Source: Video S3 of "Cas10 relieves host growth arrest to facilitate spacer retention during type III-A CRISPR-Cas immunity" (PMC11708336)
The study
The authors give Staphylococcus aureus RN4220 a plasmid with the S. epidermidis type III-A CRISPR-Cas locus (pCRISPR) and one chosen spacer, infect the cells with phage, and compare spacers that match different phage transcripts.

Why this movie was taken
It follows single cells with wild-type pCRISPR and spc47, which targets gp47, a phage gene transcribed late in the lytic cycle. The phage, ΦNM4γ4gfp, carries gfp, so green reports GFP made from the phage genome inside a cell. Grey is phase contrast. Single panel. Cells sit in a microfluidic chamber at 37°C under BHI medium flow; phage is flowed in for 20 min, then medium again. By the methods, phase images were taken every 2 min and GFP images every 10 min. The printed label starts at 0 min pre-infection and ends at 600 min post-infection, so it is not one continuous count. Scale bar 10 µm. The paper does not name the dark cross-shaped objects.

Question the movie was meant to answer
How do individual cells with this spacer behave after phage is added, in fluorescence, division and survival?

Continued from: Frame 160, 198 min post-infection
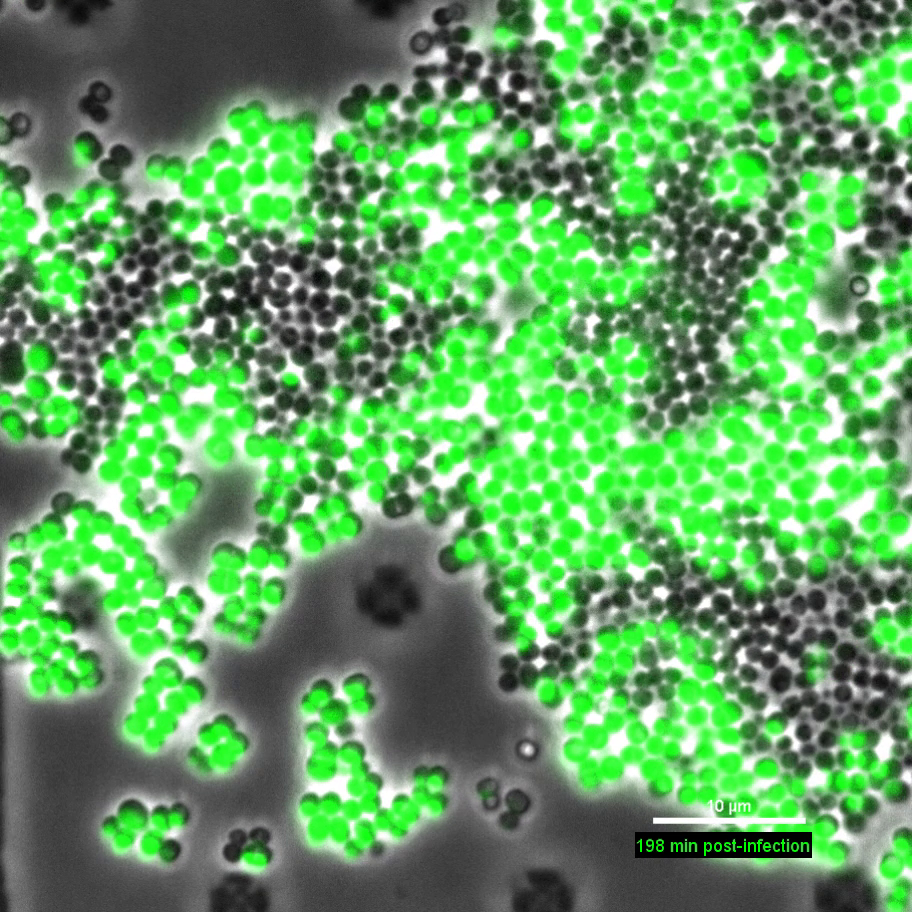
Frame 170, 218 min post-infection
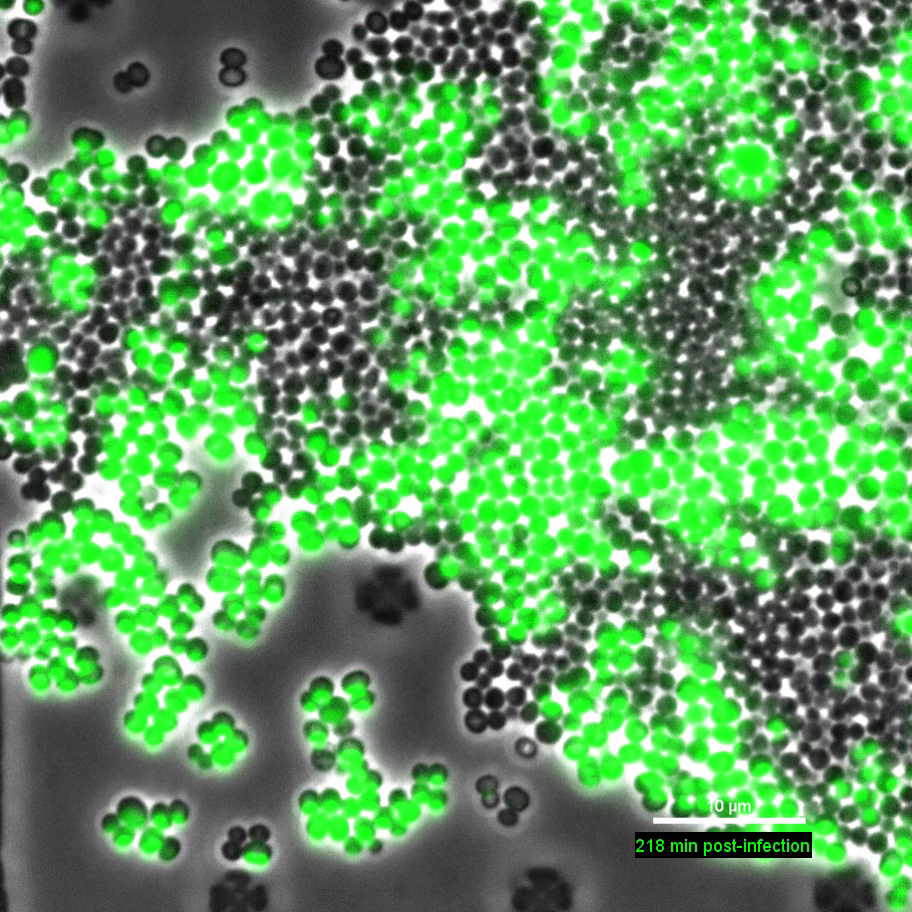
GFP-negative cells now reach the colony edges as well as filling the interior. Along the lower-middle margin, a knot of about five dark cocci grows to about a dozen in 20 min. At roughly one division per hour, division alone cannot account for that, so growth deeper in the sheet is probably also squeezing cells outward. Dark cells spread along the upper-middle edge too, but the GFP image in use dates from 200 min, so cells that moved later are not yet tested.

Most strongly GFP-positive cells still neither divide nor burst, but one clearly fails. The largest cell in the upper arm of the L-shaped group, swollen and two-lobed with a septum-like line, collapses between 198 and 200 min into a smaller, textured body, and the new GFP image shows it almost dark. Losing shape and GFP together within 2 min of phase imaging is best explained by rupture. It need not be a productive burst: its neighbours keep their outlines and positions.

Right of centre, very small, dim or dark cocci pack more tightly over a wider area. Rapid division under crowding would explain their size, and dilution of old GFP remains possible. The isolated four still contains two pale cells. Loose pairs beyond the upper-left margin shift position between frames, consistent with flow moving them rather than new growth.

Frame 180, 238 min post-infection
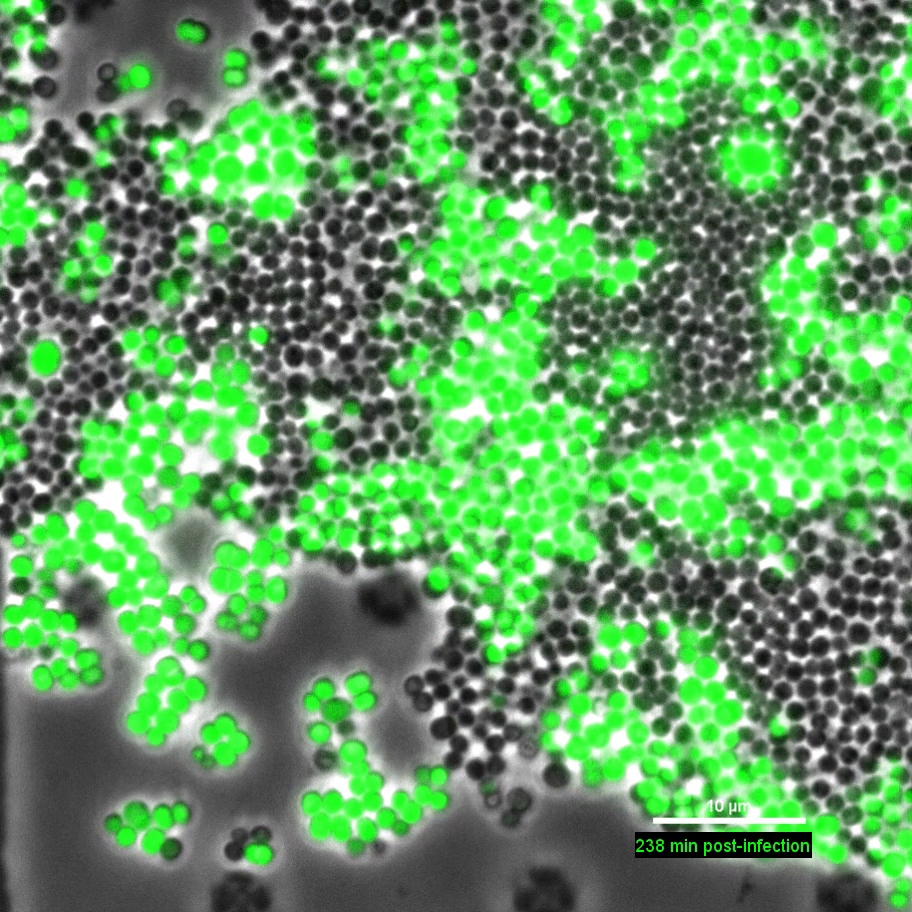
GFP-negative cells are still multiplying and are breaking the strongly GFP-positive population into smaller islands. The dark knot on the lower-middle margin roughly doubles to about two dozen cocci and spreads around the pale lone coccus beside it. This again exceeds the earlier rate of about one division per hour, so deeper growth is probably also pushing cells outward. Dark cells advance along the left margin as well, and the open pocket beside it narrows.

Apart from the collapsed cell in its upper arm, the L-shaped group keeps almost the same cells, as do the nearby small clusters, more than three hours after GFP appeared. Infection is mostly contained there without division or recovery. In the isolated four, now touched by the dark knot, the two pale cells remain pale.

The loose pairs beyond the upper-left margin prove GFP-positive in the new image at 220 min. They probably arrived already infected and looked dark only because the GFP image lagged. Part of the abrupt widening of dark areas then is also GFP realignment. The tiny cocci right of centre now look larger, so focus may have contributed to their earlier size.

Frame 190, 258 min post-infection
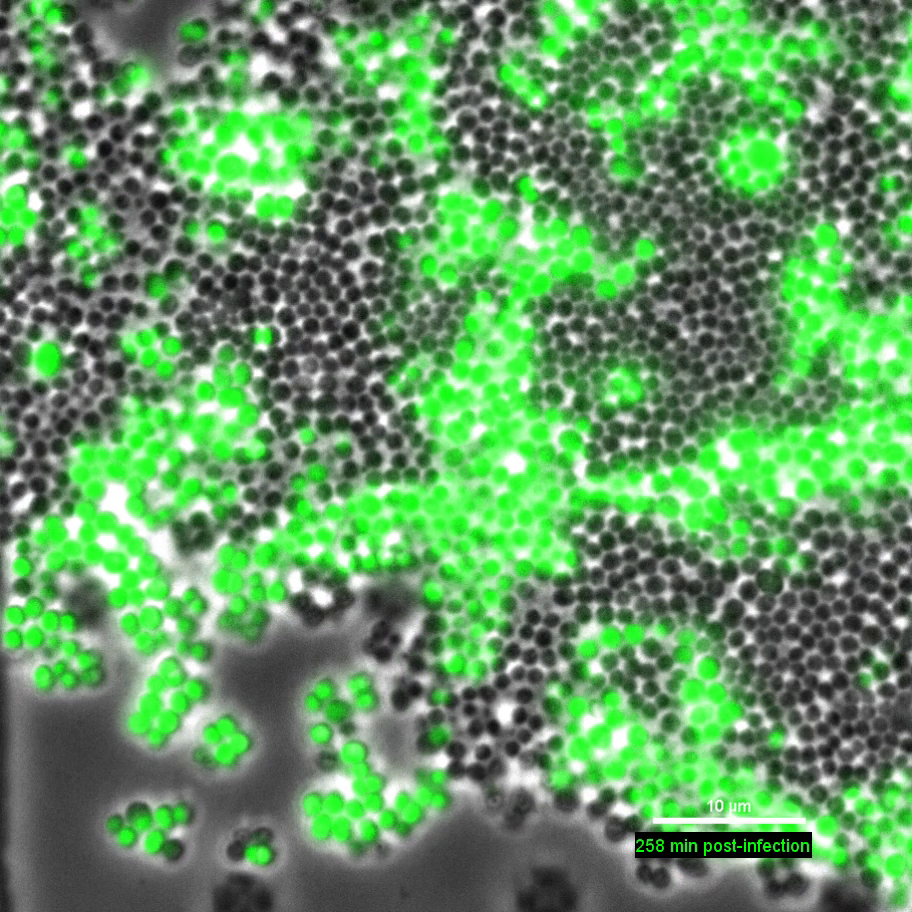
GFP-negative cells keep growing and now close most of the remaining space around the stalled, GFP-positive cells. Dark cocci pack tightly above and below the bright band right of centre, pinching its narrowest part to about one or two cells, which fits crowding rather than loss of infected cells. The sharpest narrowing coincides with the new GFP image at 240 min, so it had probably built up earlier.

Dark cells also spread along the lower margin, and the upper-left pocket largely fills. A ready-made group of four appears beside the lower-middle cross between 238 and 240 min. That is too fast for division, so these cells were probably pushed out of the sheet or carried by flow; more dark neighbours then gather around them.

Most of the L-shaped group is unchanged, but the isolated four is not. As the dark knot presses against it, its largest cell shrinks and blurs by 258 min and its pale cells lose more of their outlines, which suggests further death or displacement rather than recovery. Bright gaps within the upper-left GFP-positive island could mark a few lost cells, but displacement or the lagging GFP image could also explain them.

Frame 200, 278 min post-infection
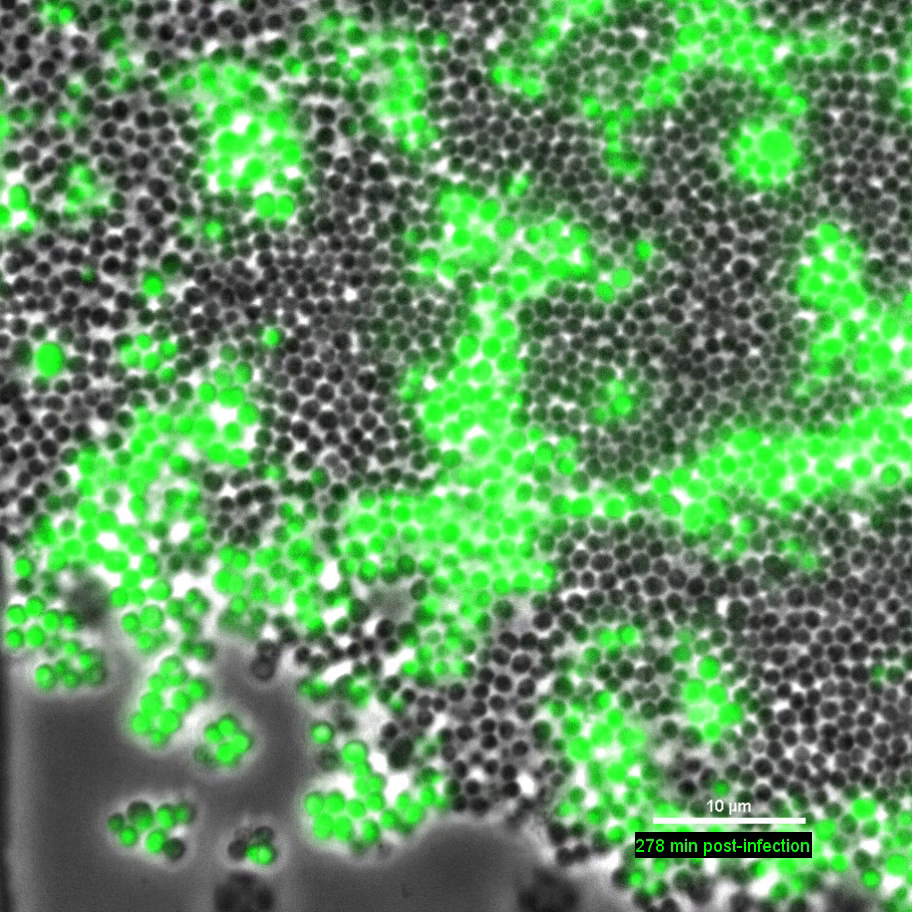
GFP-negative cells keep multiplying, and their crowding now deforms the stalled, strongly GFP-positive groups. Dark cocci fill the strip between the ring-shaped GFP-positive patch and the finger beside the lower-middle cross, shifting that finger toward the cross. The ring itself breaks into separate arcs as dark or dim cells pack inside and through it. The upper-left GFP-positive island changes from wide to tall while remaining a coherent group, so squeezing explains its new shape better than wholesale lysis. That change appears abrupt at 260 min, when the GFP image is renewed.

Scattered GFP-positive cells become rarer in the upper left, where displacement and outgrowth are both possible.

The upper arm of the L-shaped group loses order abruptly. Between 258 and 260 min a large, dimly GFP-positive cell at its top is replaced by two smaller dark bodies as dark neighbours press in. Collapse would explain this, but the surrounding cells move at the same moment, so displacement is also possible. The growing sheet overruns the deteriorating isolated four, which can no longer be recognised by 278 min. The free clusters nearby keep their cells.

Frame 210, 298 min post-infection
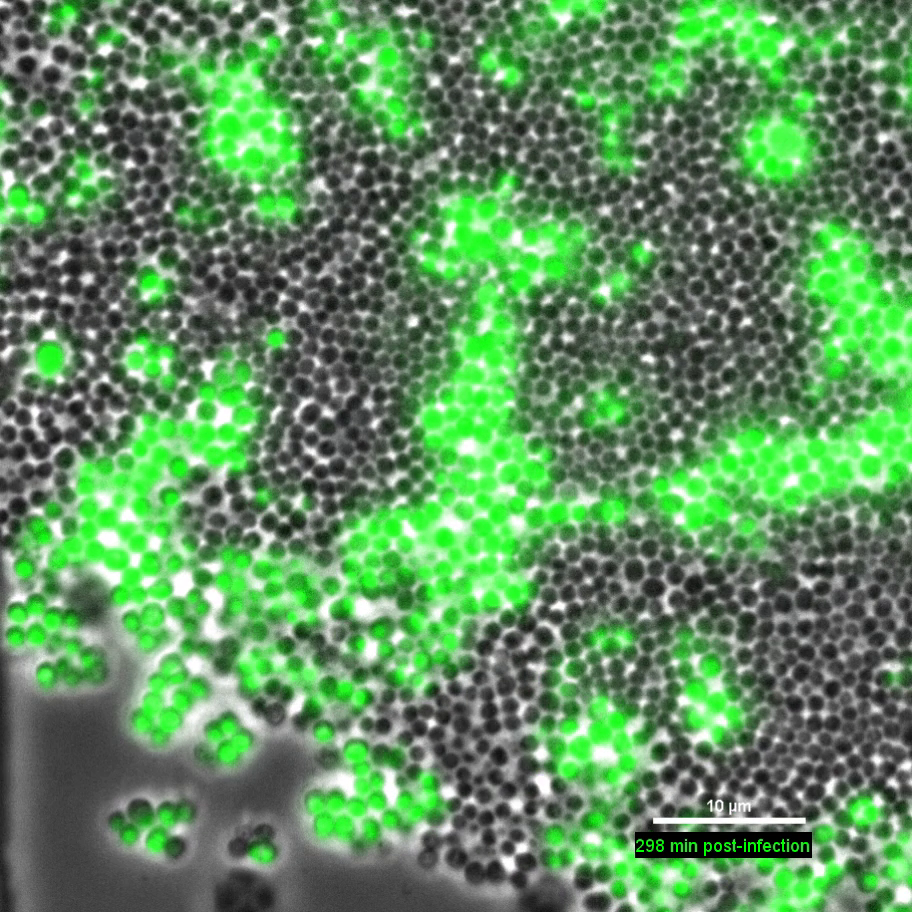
GFP-negative cells keep multiplying, and the pressure from behind now drives a wedge of dark cocci into the open space between the L-shaped group and the former ring. The wedge's edge advances gradually by about 4 µm, or three to four cell rows, in 20 min. One division at the edge could not do that, so growth deeper in the sheet is probably pushing cells outward.

The infected cells yield without clearing. The former ring's arcs gather into compact islands, and the bright band right of centre is stretched to a single file, nearly cut from its right part. Bright cells persist there, so separation explains this better than lysis.

Beside the lower-middle cross, cells that looked dark at 278 min turn out to be a mix of dim and bright at the next GFP update, so part of the dark spread I described there was GFP-positive cells displaced outward. The free cluster and the four cells beside the bottom-left cross keep their number and arrangement, now about four hours after widespread GFP expression: stalled but not visibly burst, with GFP fading in the cluster.

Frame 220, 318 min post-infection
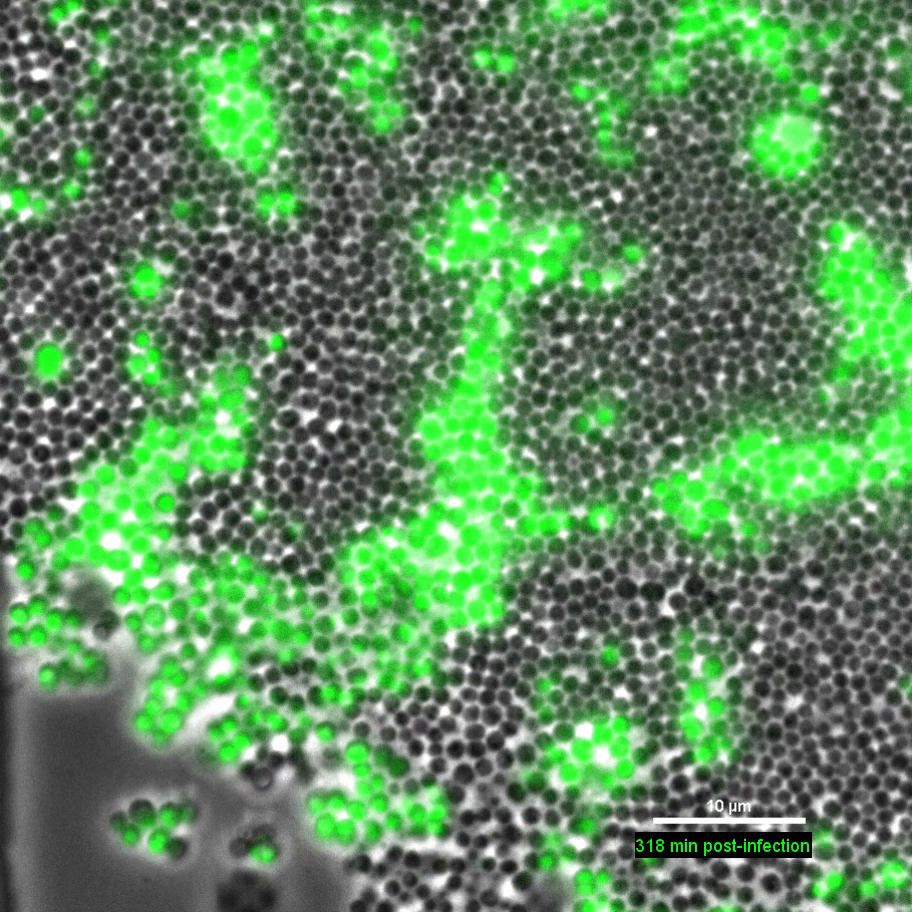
GFP-negative cells keep multiplying, and their outward push now carries dark cocci beneath the L-shaped group, advancing by at least 5 µm into space that was open at 298 min. A pale coccus at that margin moves about 4 µm outward without dividing, so cells behind it are clearly pushing.

Between the finger and the central bright band, gaps close as dim and moderately GFP-positive cells pack together. Some look small, so a few survivors may be dividing and diluting their GFP, but compaction of existing cells would look much the same.

Strongly GFP-positive groups thin mainly by being pulled apart: the single file right of centre is now just a few separated cells. The GFP-positive patch along the bottom border largely disappears at 300 min, when the GFP image is renewed. Its cells were probably pushed out of view during the preceding 20 min, though loss by lysis there cannot be excluded. The free cluster and the four cells beside the bottom-left cross remain stalled and keep their outlines.

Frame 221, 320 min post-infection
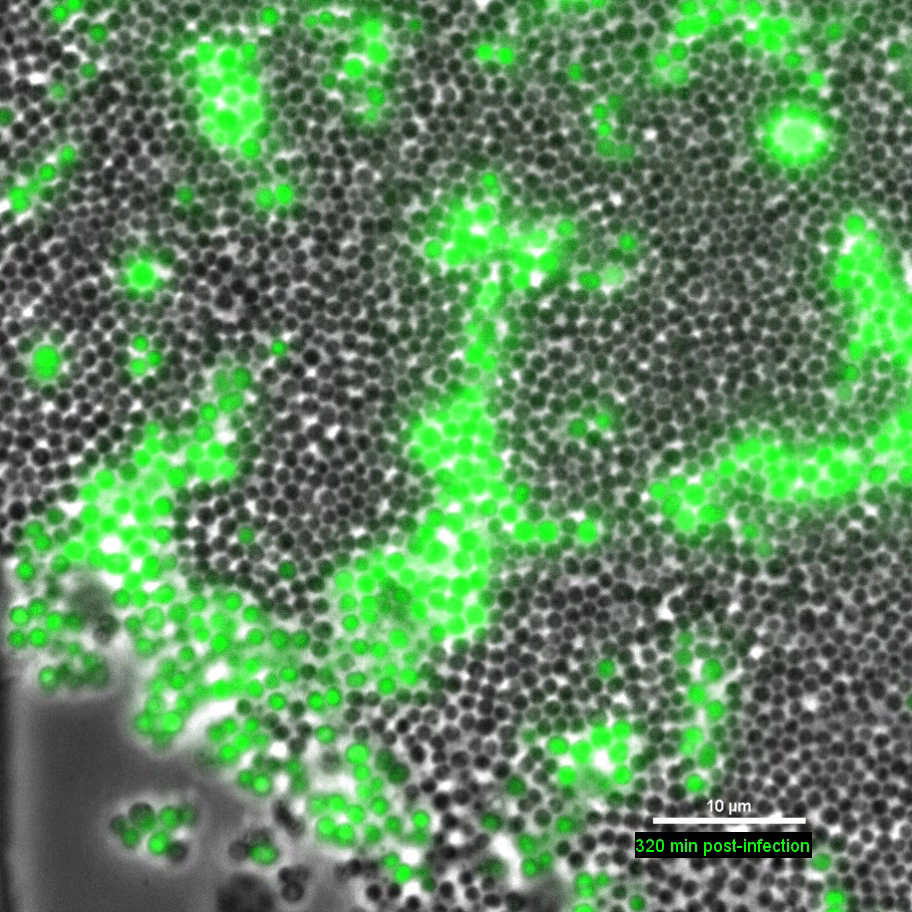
The main change is that GFP now reports where infected cells really are: this frame carries a fresh GFP image, so patches that looked smeared at 318 min resolve into separate, intact cocci. In the zone between the finger and the central band, bright, moderate and dark cells lie side by side. That mixture fits stalled infected cells shuffled among growing neighbours, perhaps with a few survivors diluting GFP, but no cell can be followed through a division. The apparent loss of GFP around the patch edges is realignment, not clearance in 2 min.

Real movement is concentrated at the free edge. The L-shaped group keeps its left base, while its right end loosens and bright cells sit farther out. The pale coccus beside it has left its place, so crowding, possibly helped by flow, moved it abruptly. The free cluster and the four cells beside the bottom-left cross keep their number, still stalled.

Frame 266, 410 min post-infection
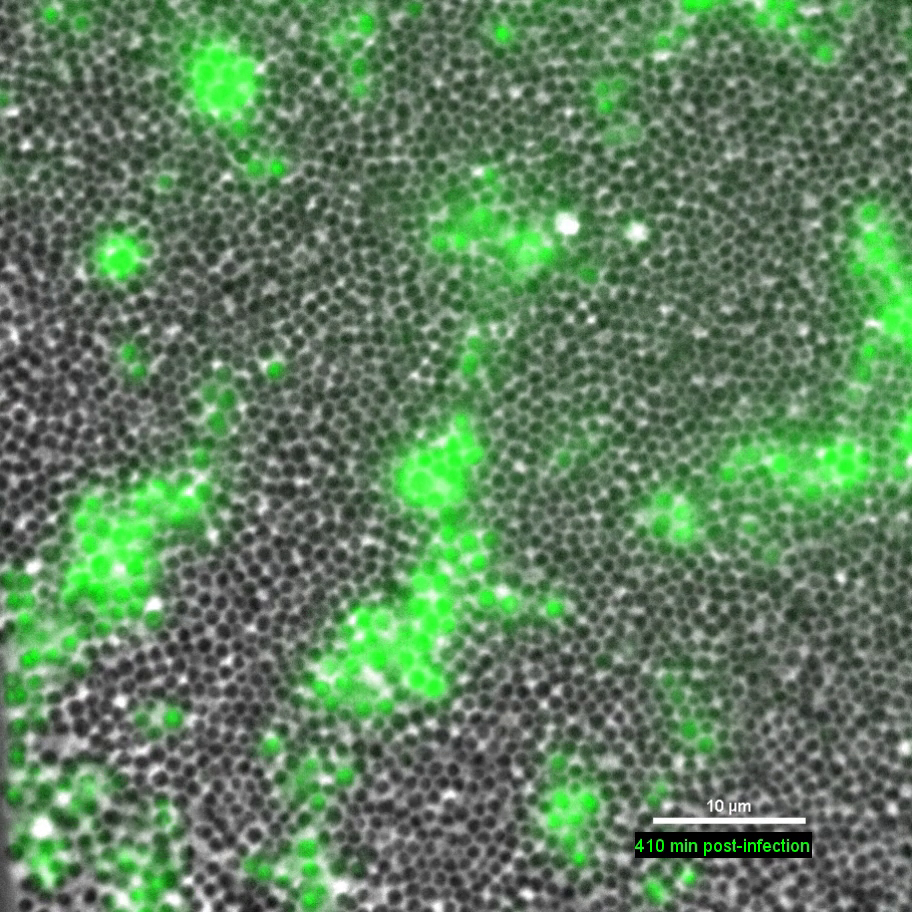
GFP-negative cells have completed their takeover of the open space. Dark cocci between the left GFP-positive patch and the central band push through the mixed GFP zone, splitting it by 380 min and sweeping its cells toward the lower-left margin. The free cluster there is engulfed as the chamber fills. From 380 to 410 min the arrangement hardly changes and the cocci look smaller and tighter, so crowding, perhaps with limited nutrients, probably slows expansion.

Strongly GFP-positive cells mostly persist as enlarged, tightly grouped cocci in shrinking islands: the central neck breaks up and the right-hand band separates. The upper-middle island also dims and blurs, which could mean GFP loss, death or cells leaving focus.

One infected cell clearly fails. The large, round GFP-positive body at upper right is a single giant coccus, pale and swollen to well over twice the width of its neighbours, as if growth had continued without division while its envelope weakened. It vanishes between 338 and 340 min, most of its GFP is gone in the image taken then, and small cocci close over its place. This is best explained by rupture. The weak glow left there fades by 360 min and no ring of newly GFP-positive cells follows, so productive phage spread is not evident.

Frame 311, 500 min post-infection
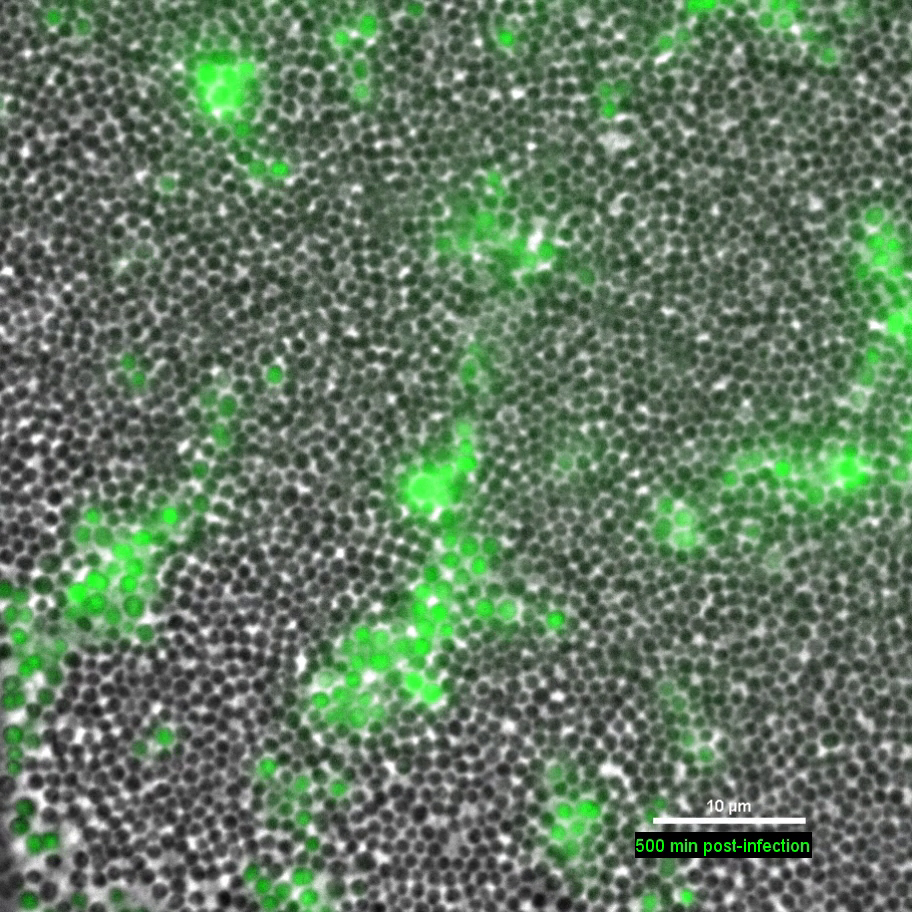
GFP-negative cells have nearly stopped expanding because the chamber is full, so this interval mostly shows how long infected cells persist. An early push by dark cocci carries most of the GFP-positive cells out of the lower-left corner by about 440 min. After that, neighbours largely keep their places, fitting growth limited by crowding and perhaps nutrients.

In the left and lower-central islands, enlarged infected cocci remain recognisable without clear division, but GFP declines gradually and unevenly, leaving bright and dim neighbours. Dilution is therefore unlikely here; little new synthesis combined with slow GFP loss, leakage from damaged cells or bleaching could explain it. Intact outlines do not prove viability.

The compact, round GFP-positive body at the left is a single enlarged infected cell, and it fails within minutes: dense until 490 min, it loses its density by 494 min, leaves a bright gap, and has no GFP in the 500 min image, with ordinary cocci closing in. Rupture or sudden leakage explains this best. Nearby cells are not newly GFP-positive at 500 min, although a few minutes is too short to exclude phage release.

